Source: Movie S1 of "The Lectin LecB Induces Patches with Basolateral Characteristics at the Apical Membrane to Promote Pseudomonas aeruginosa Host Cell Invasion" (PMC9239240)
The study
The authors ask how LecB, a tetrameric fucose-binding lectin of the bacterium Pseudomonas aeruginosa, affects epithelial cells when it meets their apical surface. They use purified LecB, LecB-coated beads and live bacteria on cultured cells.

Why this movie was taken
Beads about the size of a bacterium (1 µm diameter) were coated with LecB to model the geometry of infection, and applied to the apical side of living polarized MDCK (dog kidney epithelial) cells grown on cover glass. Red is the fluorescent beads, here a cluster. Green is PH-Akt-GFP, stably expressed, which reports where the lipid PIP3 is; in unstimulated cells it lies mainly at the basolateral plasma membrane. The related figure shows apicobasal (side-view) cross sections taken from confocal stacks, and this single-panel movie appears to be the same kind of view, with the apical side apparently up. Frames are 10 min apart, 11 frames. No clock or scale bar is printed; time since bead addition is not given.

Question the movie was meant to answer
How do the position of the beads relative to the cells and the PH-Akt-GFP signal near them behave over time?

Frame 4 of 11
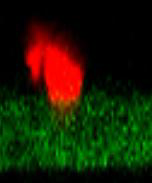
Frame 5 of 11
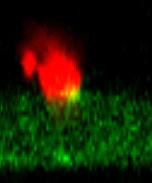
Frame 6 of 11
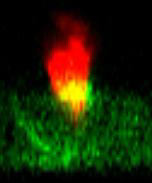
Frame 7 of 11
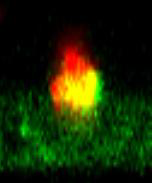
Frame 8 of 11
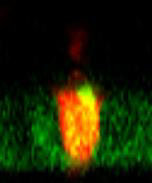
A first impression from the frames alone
The PIP3 response keeps the same side from start to entry. Frames show: the first patch is on one lower flank. The bead-free reporter rim stands on that flank in frames 6 and 7, and the cap at the apical end in frame 8 is on the same side. The opposite outer edge stays poor in reporter. Inference: the cell may wrap from one side, rolling a membrane sheet over the beads instead of closing a symmetric cup. The bias could come from a nearby junction, an existing actin structure or tighter local adhesion. It is remarkable because it persists while the beads rearrange and sink.

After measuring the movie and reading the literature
Signal lipid leans to one bead-cluster side
In the one bead clump filmed (1 of 1), a signalling lipid in a kidney cell appeared first at one edge and stayed brighter on that side in 4 of 4 frames while spreading over the rest, but a single side-view slice cannot show whether the cell wrapped the beads from one side.

The tests that would decide this finding cannot be run: there is one event, one section plane, no other movie, no membrane or actin marker, and no measurable channel registration. What follows describes 1 of 1 bead cluster.

When this MDCK cell first answers the LecB beads, its PIP3 reporter does not light up evenly. In frame 5 a small patch sits 12 px right of the bead centre. In frames 6-7 the patch is large and clipped, and reporter extends past the right bead edge (rim excess 131, 139) far more than past the left (31, 16). In frame 8 the brightest spot is at the upper right. Overall the right is brighter in 4 of 4 frames; the bead-free rim appears in 3 of 4. Bleed-through is too weak to explain this.

The first reader overstated it. The left half also carries strong signal by frames 6-7 (127, 103). Relative offset falls from 0.69 to 0.19 half-widths. In frame 6 the patch is centred on the bead tip, and in frame 8 only 5 of 9 depth bins are right-biased. In frame 9 the brightest spot is on the left, in frame 10 lower right.

The best reading is local ignition, then spread, with beads re-seating on the active site: the bead tip jumps from x 59 to 76, near the patch's starting x of 72. Results also count against it. The patch did not start at the deepest bead point but 13 px to its right. It spread left only relative to the beads; in the image its right edge moved more. Drift is unmeasured. I give this reading 0.45.

One-sided wrapping remains possible. The rim, however, is about 0.3 um by inferred scale, and a trial 4-7 px channel shift removes the rim difference in frames 6-8, though not the frame-5 start. An irregular or tilted three-dimensional cup is equally open. The bias is seen; its cause is untested.

The paper prints the same sequence as Fig 2C but discusses only transient accumulation before uptake. Figs 1 and 3 contain no beads. Nearest opened work shows irregular bead cups in COS-7 cells; PIP3 domains growing from small origins and rolling Akt-PH-rich macrophage ruffles are also known. Two key MDCK-Pseudomonas papers were unavailable. I score it as one unremarked example of a known kind. Re-slicing the stack with measured registration, over many events, would decide it.

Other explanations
1. True one-sided wrapping by a membrane sheet. For: right rim in 3 of 4 frames, rightward patch growth in image coordinates, upper-right cap in frame 8. Against: both halves labelled by frame 6, patch centred on the bead tip in frame 6, no rim in frame 8, side lost in 9; no membrane or actin marker. About 0.15.
2. Section plane, hidden out-of-plane beads or ordinary irregular 3D cup. For: one plane, a cluster that changes shape every 10 min. Partly against: a symmetric cup on a symmetric cluster would look two-sided in any vertical cut, so a tilted or irregular target is needed. About 0.20. Not testable without the stack.
3. Constant GFP/far-red channel offset, or bead movement between channel exposures, enlarging a smaller real bias. For: 4-7 px removes the frame 6-8 rim difference. Against: frame 5 survives, and the frame-7 half-difference survives 7 px (146/180) but not 10 px (160/160); the weak clue in frames 1-4 points the other way, in frame 5 the same way. About 0.13 as main cause.
4. A nearby junction sets the side. For: both marked patches in fixed Fig 2A lie near lateral membranes (2 of 2, by eye). Against: no lateral membrane is resolvable right of the beads; the oblique bright line in frame 6 is on the left. About 0.07.

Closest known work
Nearest opened: PMC2991294. IgG-bead uptake in COS-7 cells; cups range from regular to angularly irregular in every condition, with large-ruffle engulfment in passive-zipper simulations. Same: uneven bead cups in a non-professional phagocyte. Different: fixed time points, receptor signal, no PIP3 course. Left as new: only that one live PIP3 patch on an epithelial apical surface stayed biased to one side for 4 frames (1 event).
PMC8355319 (passages opened): Akt-PH-rich macrophage ruffle rolls over and fuses back. Same: PI3K-rich one-sheet enclosure. Different: macrophage, fluid uptake, full 3D.
PMC7614961 (passages opened): PIP3 domains expand from small origins into cups in Dictyostelium. Different: no particle, amoeba.
PMC4223071 (passages opened): PIP3-rich apical MDCK protrusions at P. aeruginosa aggregates; same cell type and reporter, no sidedness in the passages read.
PMC2064102 and PMC3813436: attempted, not available; sidedness there is not excluded.
PMC5158079: abstract only; bacteria adhere at multicellular junctions, mostly on dead cells; a lead only.

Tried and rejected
Registration from dark holes in frames 9-11: first pass suggested +7 and +11 px in frames 10-11, the flattened 2D search gave flat or boundary optima; unusable. Registration from faint green over beads: shallow, -5 to -2 px in frames 1-4, about +10 in frame 5; unusable. Drift by layer correlation: -11 to +20 px, r 0.32-0.67, two at the search limit; unusable. Start at deepest contact: rejected in this plane, patch 13 px from the bead tip. Simple one-way leftward spread: only holds relative to the beads. Repeated frames: none. Bead bleed-through: too weak, 1.4-3.6 grey levels in frames 1-5. Four frames as four independent votes: rejected. Side persistence in print: not found in 8 searches.

